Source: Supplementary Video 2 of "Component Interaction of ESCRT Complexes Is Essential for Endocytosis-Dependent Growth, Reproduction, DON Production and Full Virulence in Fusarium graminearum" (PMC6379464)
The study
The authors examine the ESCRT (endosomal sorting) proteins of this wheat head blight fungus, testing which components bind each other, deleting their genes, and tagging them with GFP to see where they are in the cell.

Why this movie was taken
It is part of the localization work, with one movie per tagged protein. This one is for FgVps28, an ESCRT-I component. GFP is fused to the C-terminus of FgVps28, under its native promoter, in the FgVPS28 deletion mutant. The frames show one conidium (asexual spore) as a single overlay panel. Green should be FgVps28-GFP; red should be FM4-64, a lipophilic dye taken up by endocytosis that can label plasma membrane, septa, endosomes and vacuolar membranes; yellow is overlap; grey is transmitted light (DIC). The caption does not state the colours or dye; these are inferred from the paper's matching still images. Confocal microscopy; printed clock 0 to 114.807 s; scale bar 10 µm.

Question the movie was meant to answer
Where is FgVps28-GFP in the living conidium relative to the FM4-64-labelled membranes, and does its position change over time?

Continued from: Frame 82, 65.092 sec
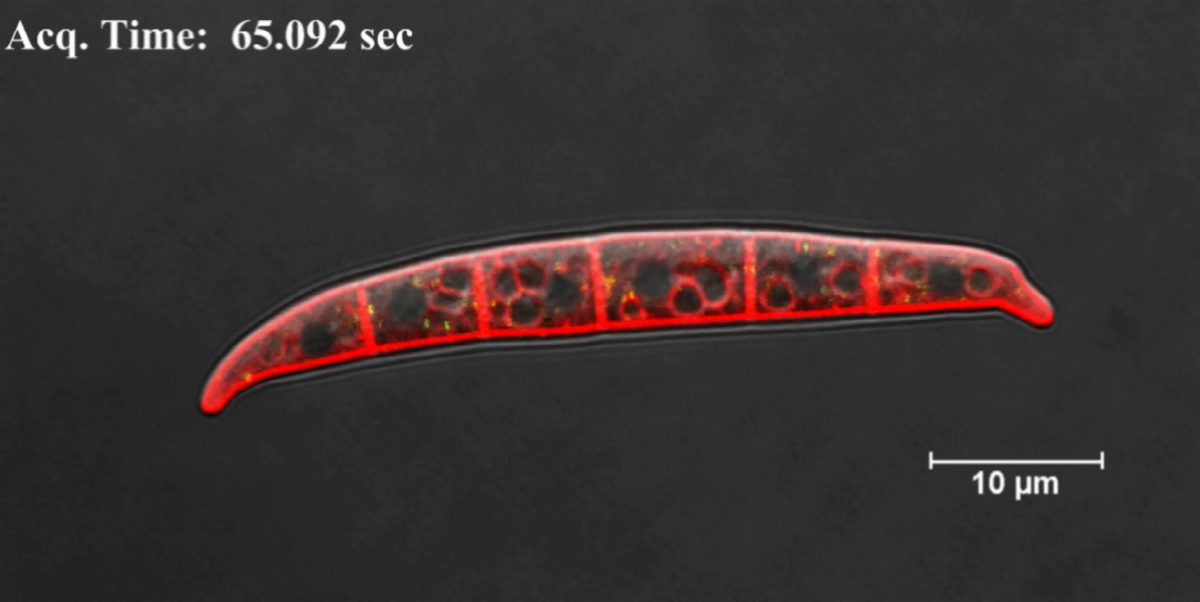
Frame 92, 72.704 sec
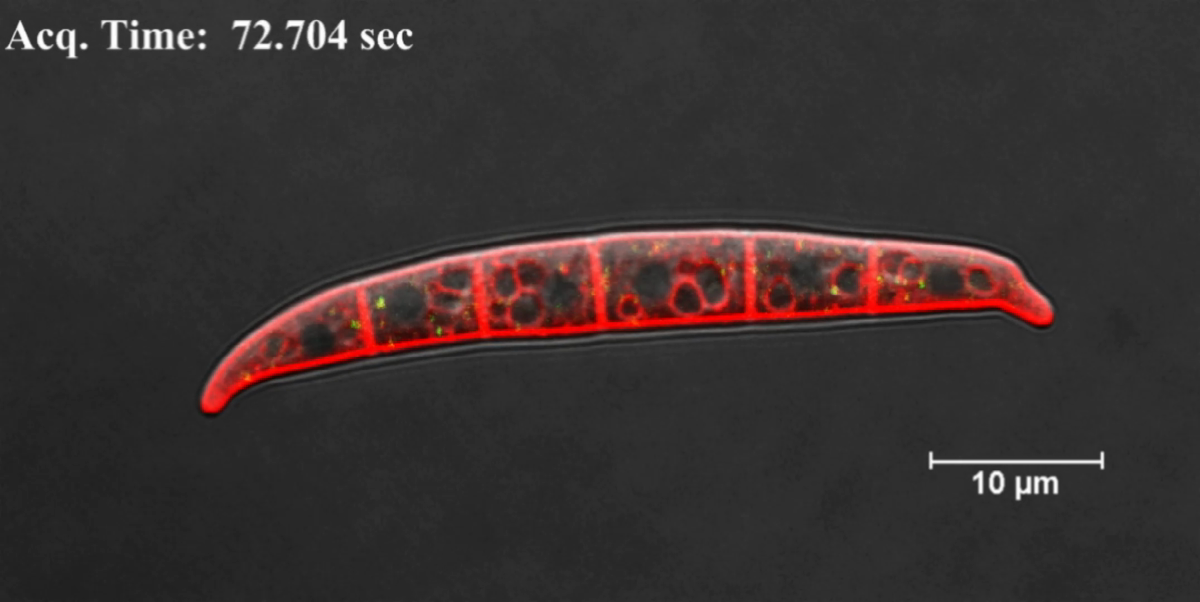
The FgVps28 endosomes mostly leave the small ring near the middle septum, so that contact was short-lived. By 68.9 s the compact group on its rim has given way to smaller spots, while an FM4-64-positive group sits about 1–2 µm away, between septum and presumed nucleus. By 72.7 s that group is gone too, with a few puncta at the septum and others near the upper plasma membrane. The ring keeps its size and gains no GFP coat, which favours tethering and release over fusion, although focus loss could contribute.

Toward the tapered end, GFP-rich puncta build up between the outermost septum and the adjacent presumed nucleus over two steps, and others appear across the septum. Low FM4-64 overlap could reflect motion between exposures, but signal staying there for two samples makes less dye plausible.

The neighbour's group near the plasma membrane holds until 68.9 s, about 19 s in all, then thins as a bright punctum appears beside a vacuole there.

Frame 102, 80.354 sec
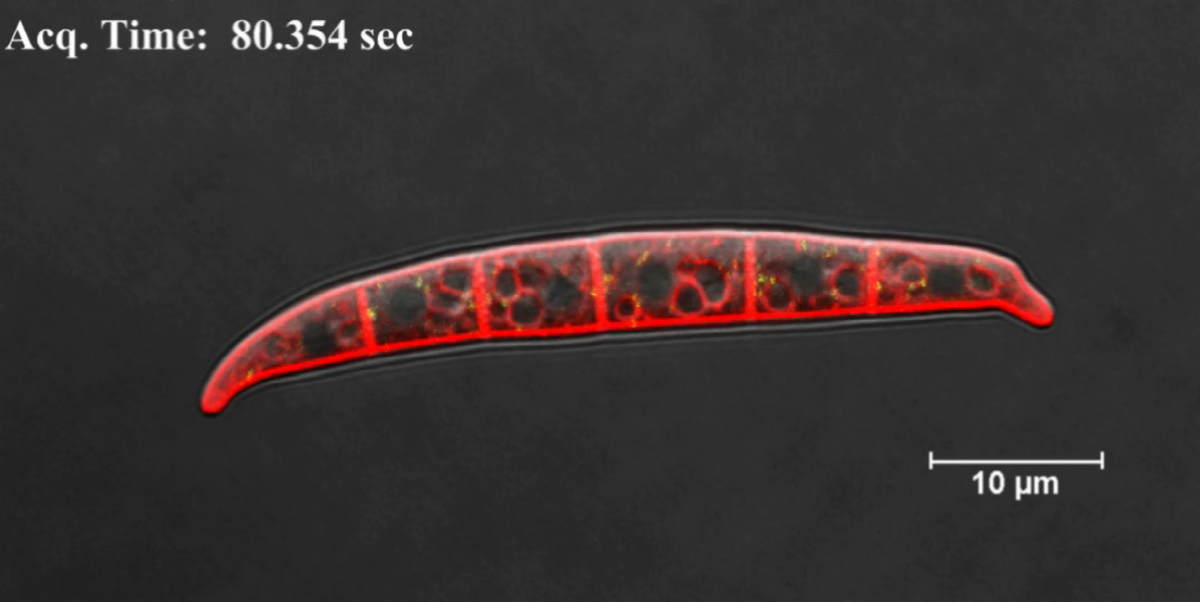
The FgVps28 endosomes leave one vacuole and gather again at a familiar site in the same compartment. In the neighbour of the large compartment, the bright punctum beside the vacuole nearest the blunter end spreads into a short arc along its rim by 76.5 s. One step later the arc is gone, and a GFP-rich group sits about 4 µm away, between the other vacuole and the septum facing the large compartment. A motor run of about 1 µm/s could link the two, but no intermediate was caught and arrival from another depth is possible. The repeated use of this site strengthens the idea of a preferred stopping place.

Puncta return to the small ring's rim at 76.5 s and are still there at 80.4 s, so contact is repeated, without visible fusion or a GFP coat.

Toward the tapered end, the GFP-rich punctum that lay between the presumed nucleus and the outermost septum moves up to half a micrometre per step until it rests on the septal face, while the spot across the septum is lost. It now overlaps FM4-64 strongly, but the septum itself carries the dye, so this overlap does not tell whether the endosome does. Another punctum sits over the presumed nucleus.

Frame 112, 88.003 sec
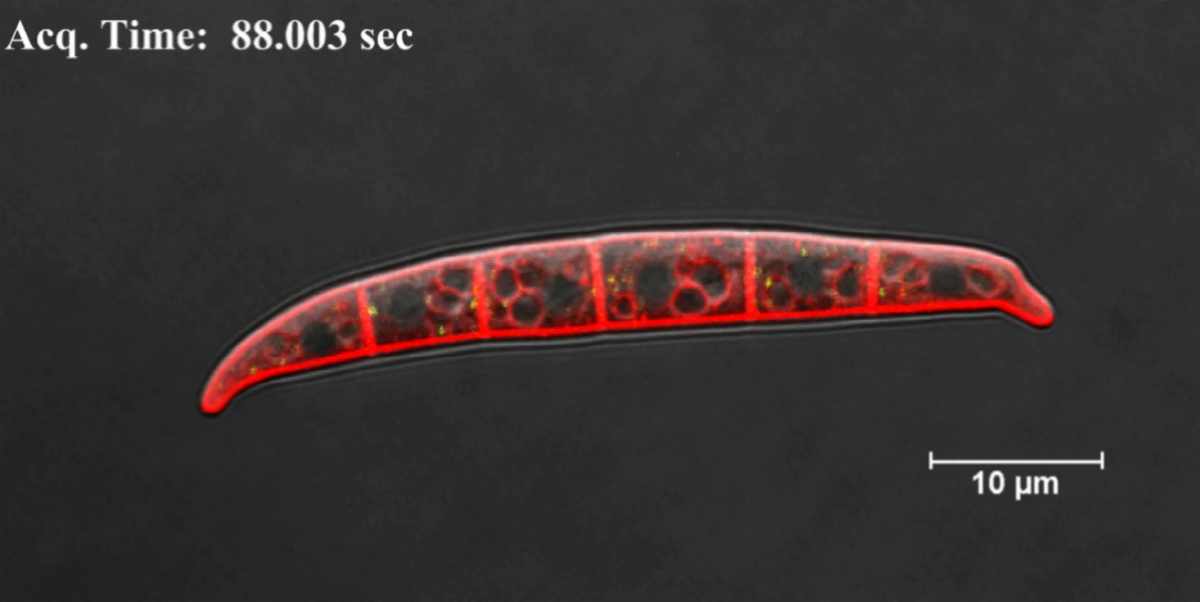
The FgVps28 endosomes hold at some stopping places while emptying others. In the neighbour of the large compartment, the GFP-rich group between septum and vacuole loses most of its septal part at 84.2 s, leaving a punctum at the vacuole's edge. By 88.0 s that punctum has brightened on the rim, about 1 µm from the septum, and only a weaker signal is back against the septum. This suggests tethering at the vacuole with looser exchange at the septum, although individual endosomes cannot be followed through the gap. Toward the tapered end, the punctum on the outermost septum's face stays put through both steps.

Elsewhere contacts end. The small ring near the middle septum loses nearly all its puncta by 84.2 s, and in the blunter end compartment the group beside the presumed nucleus, which had thinned and rebuilt over about 30 s, is lost too. In the large compartment, puncta gather about 1 µm inside the middle septum at 84.2 s, then spread into smaller spots above the small ring. Others appear around the next septum toward the tapered end.

The smaller touching vacuole broadens along the spore by 88.0 s with its partition intact, and vacuolar rims still lack a continuous GFP coat.

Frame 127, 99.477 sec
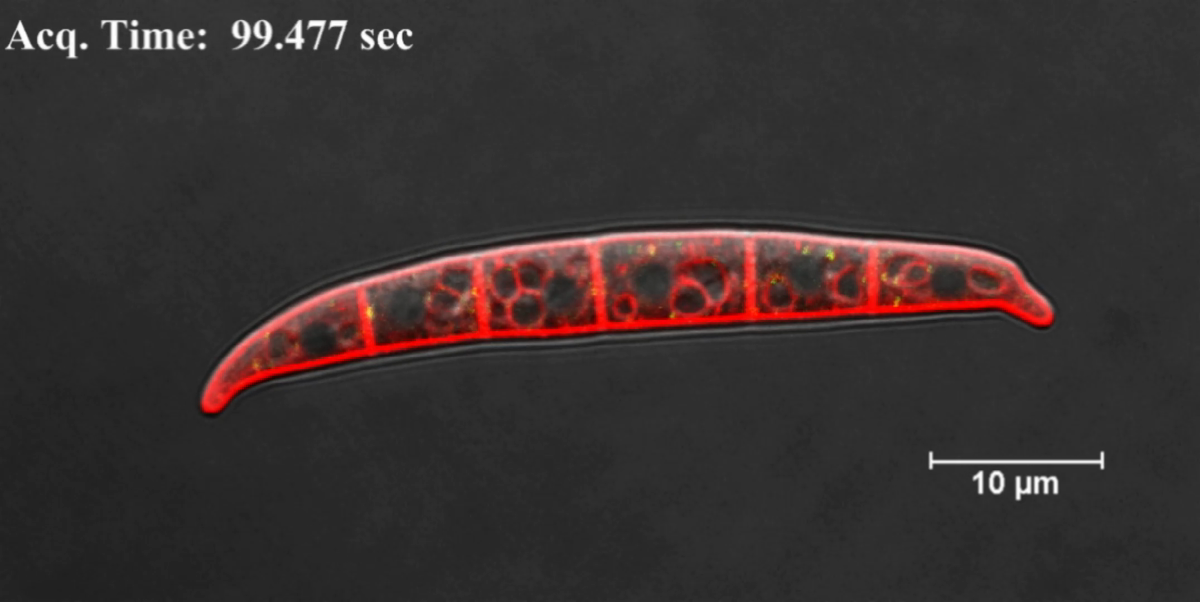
The FgVps28 endosomes build up near the plasma membrane while several septal groups stay put. In the neighbour of the large compartment, GFP-rich spots remain against the septum through 95.6 s and are gone by 99.5 s, leaving puncta along the nearby vacuole's rim. A separate group grows about sixfold between 88.0 and 99.5 s at the membrane-side site occupied for about 19 s earlier, so this too may be a preferred stopping place. About 1.6 µm from it, the smaller punctum over the presumed nucleus has kept its place for about 50 s. Arrival from another depth is also possible.

Toward the tapered end, the punctum on the outermost septum's face has now held for over 20 s, and one on the tapered side of the middle septum for longer, so tethered or confined endosomes coexist with moving ones.

In the large compartment, the puncta inside the middle septum mostly clear by 91.8 s, and by 95.6 s spots string out under the plasma membrane above the presumed nucleus. Endosomes may have moved along microtubules there, but none was followed. Puncta between the clustered vacuoles toward the tapered end at 91.8–95.6 s mostly fade by 99.5 s, another brief contact. The touching vacuoles keep their partition.

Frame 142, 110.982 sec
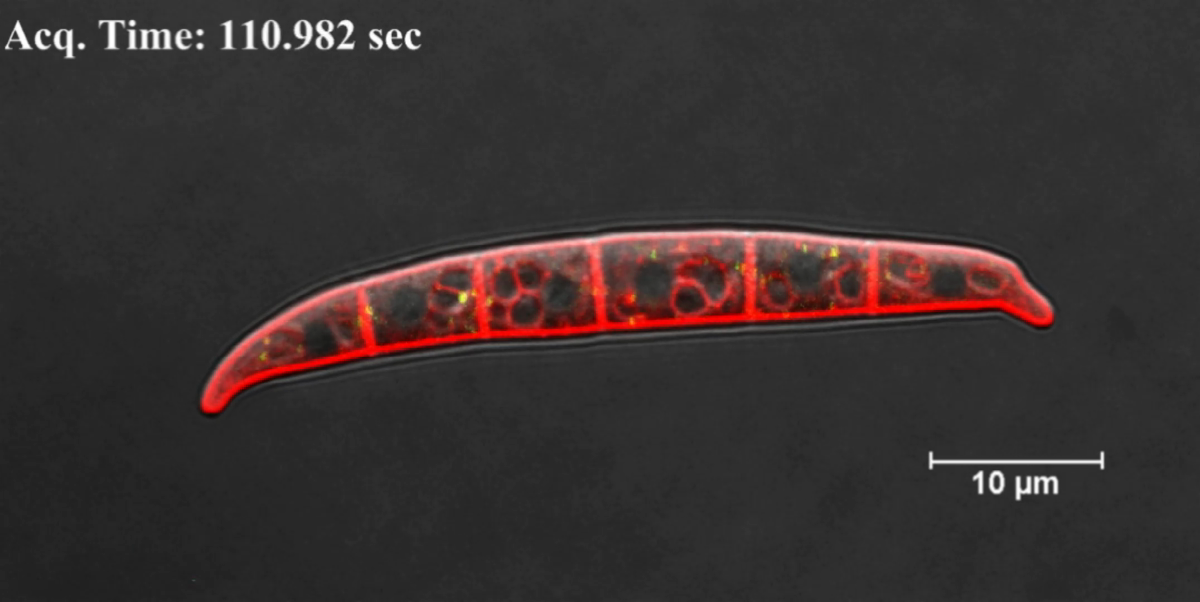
The FgVps28 endosomes linger beneath the plasma membrane and on septal faces while others gather near a vacuole. In the neighbour of the large compartment, the membrane-side group has stayed for about 15 s, supporting a preferred stopping place. It is GFP-rich until 103.3 s, then overlaps FM4-64 slightly more with little displacement, so small movements between channel exposures or arrival of dye-bearing endosomes could explain the change. A broken arc of puncta on the vacuole nearest the large compartment thins after 103.3 s, another temporary contact. The punctum on the outermost septum toward the tapered end still holds.

Toward the tapered end, GFP rises about twelvefold over two steps, to the brightest group in the spore, between vacuoles and the next septum. It lies across that septum from the bright spot that faded by 42.1 s, so it is not the same site.

The small ring near the middle septum loses its open outline by 111.0 s, becoming an irregular FM4-64 patch with puncta beside it; it may have left focus, flattened or collapsed. In the blunter end compartment, the smaller vacuole of the pair beside the septum, once next to its partner, now appears as a ring inside the larger one's outline. It may overlie or indent it; one plane cannot show engulfment. The touching vacuoles keep their partition.

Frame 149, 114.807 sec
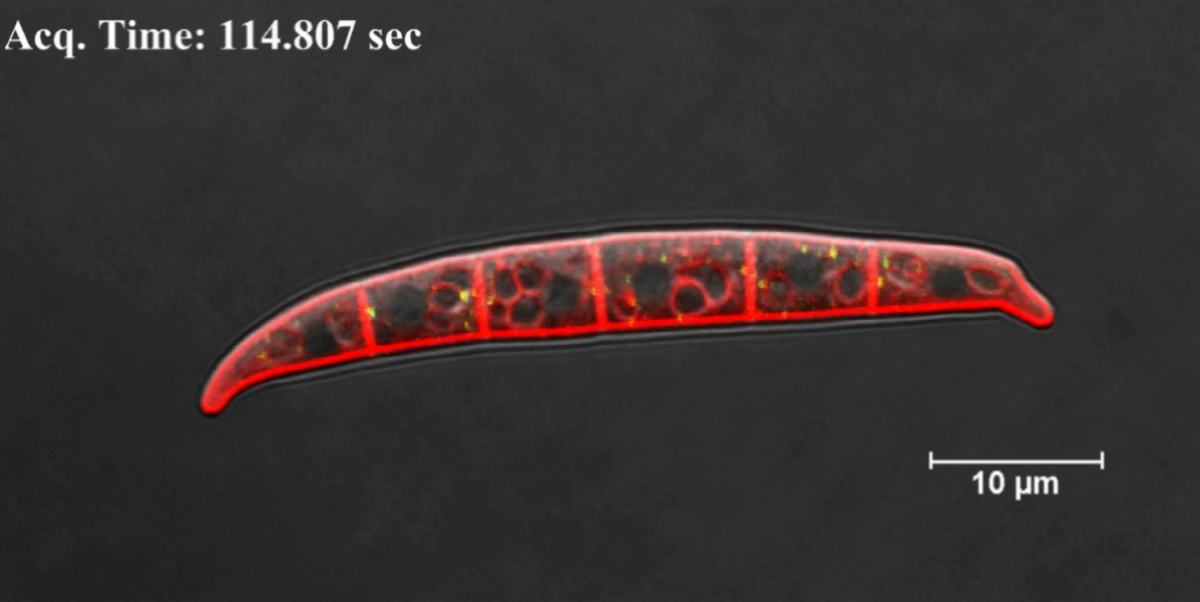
The FgVps28 endosomes regather beside septa while long-held groups stay put, so pausing and relocation continue to the end of the movie. In the neighbour of the large compartment, the membrane-side group has now held for about 19 s and the smaller punctum over the presumed nucleus for about 65 s, while GFP-bearing spots return between the vacuole and the septum facing the large compartment, the site reoccupied several times before. The punctum on the outermost septum toward the tapered end, in place for over 30 s, brightens by about half, and puncta reappear just inside the blunter end compartment; local arrivals or a change of depth could explain both. The group between vacuoles and septum toward the tapered end persists as the adjacent vacuole's outline becomes rounder.

Near the middle septum, a darker interior partly bounded by FM4-64 is again suggested, making focus or shape change likelier than collapse of the small ring.

Over 115 s, FgVps28 stays on mostly FM4-64-positive puncta, probably endosomes, some moving and some held for tens of seconds, that contact vacuoles without continuously coating their rims. Delivery of cargo into vacuoles was not seen.

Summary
This conidium carries FgVps28 on small compartments, probably endosomes, some mobile and some held in place. In yeast and animal cells, Vps28 belongs to ESCRT-I, which is recruited to endosomes, binds ubiquitinated membrane proteins and helps direct them towards vacuolar or lysosomal degradation. From 0 s, FgVps28-GFP sits in about 17–34 resolvable puncta per sample that mostly overlap FM4-64, while the septa and presumed nuclei keep their places. About half the puncta have a punctum within 0.4 µm of the same spot 3.8 s later, against about 4% by chance; the rest move, disperse or change depth. At the septum between the large compartment and its neighbour toward the blunter end, they lie mainly on the large compartment's face at 26.8 s and build up on the neighbour's face at 30.6–34.5 s. The large compartment's face clears by 49.8 s and refills at 57.4 s; the neighbour's refills at 80.4 s and is empty at 99.5 s. Others stay for far longer: a punctum over the neighbour's presumed nucleus from about 50 s to the end, one on the tapered side of the middle septum for about 40 s, and one on the outermost septum toward the tapered end for over 30 s. Contacts with vacuoles come and go. Motor transport along microtubules with pauses and tethering could explain this pattern; exchange with other depths contributes an unknown share.

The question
The movie answers this partly. FgVps28-GFP lies on cytoplasmic puncta, most of them FM4-64-positive, often beside septa or vacuoles, without a continuous coat on the plasma membrane, septa or vacuolar rims. Away from septa, FM4-64 at the puncta is about twice that 1–2 µm away. Its position changes within single steps (26.8–30.6 and 95.6–99.5 s), but part of it stays fixed for tens of seconds. Endosomal identity remains an inference, because FM4-64 labels several membranes, overlap at a septum may come from the septum, some puncta are GFP-rich, and the channels may not be simultaneous. Speeds, passage through septal pores and cargo delivery are unresolved.

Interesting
1. FgVps28 puncta repeatedly occupy, or remain at, the same sites on septal faces, under the plasma membrane and over a presumed nucleus. These could be tethering sites, microtubule ends or simply gaps between large organelles. I am confident of the recurrence and the long holds, not of the cause. Fast volumetric imaging with labelled tubulin, with and without microtubule depolymerization, would separate these.

2. Puncta touch vacuoles for seconds to tens of seconds, yet the rims never gain a continuous GFP coat. The small ring near the middle septum carries groups at 49.8–53.6, 65.1 and 76.5–80.4 s and is nearly bare by 84.2 s. FgVps28 may leave endosomes before fusion, or these contacts may not lead to fusion. Imaging FgVps28 with a vacuolar membrane marker and a fluorescent ubiquitinated cargo, including in a vacuole-fusion mutant, would test it.

3. Vacuoles reshape without visible fusion. The smaller touching vacuole's cross-section grows from about 1.0 to 1.6 µm² and its long axis turns along the spore by 88 s, while the partition persists. In the blunter end compartment, two vacuoles first side by side appear one within the other's outline from 107 s. Swelling, membrane exchange, indentation or a change of depth are all possible. Volumetric imaging with a vacuolar membrane marker would test this.

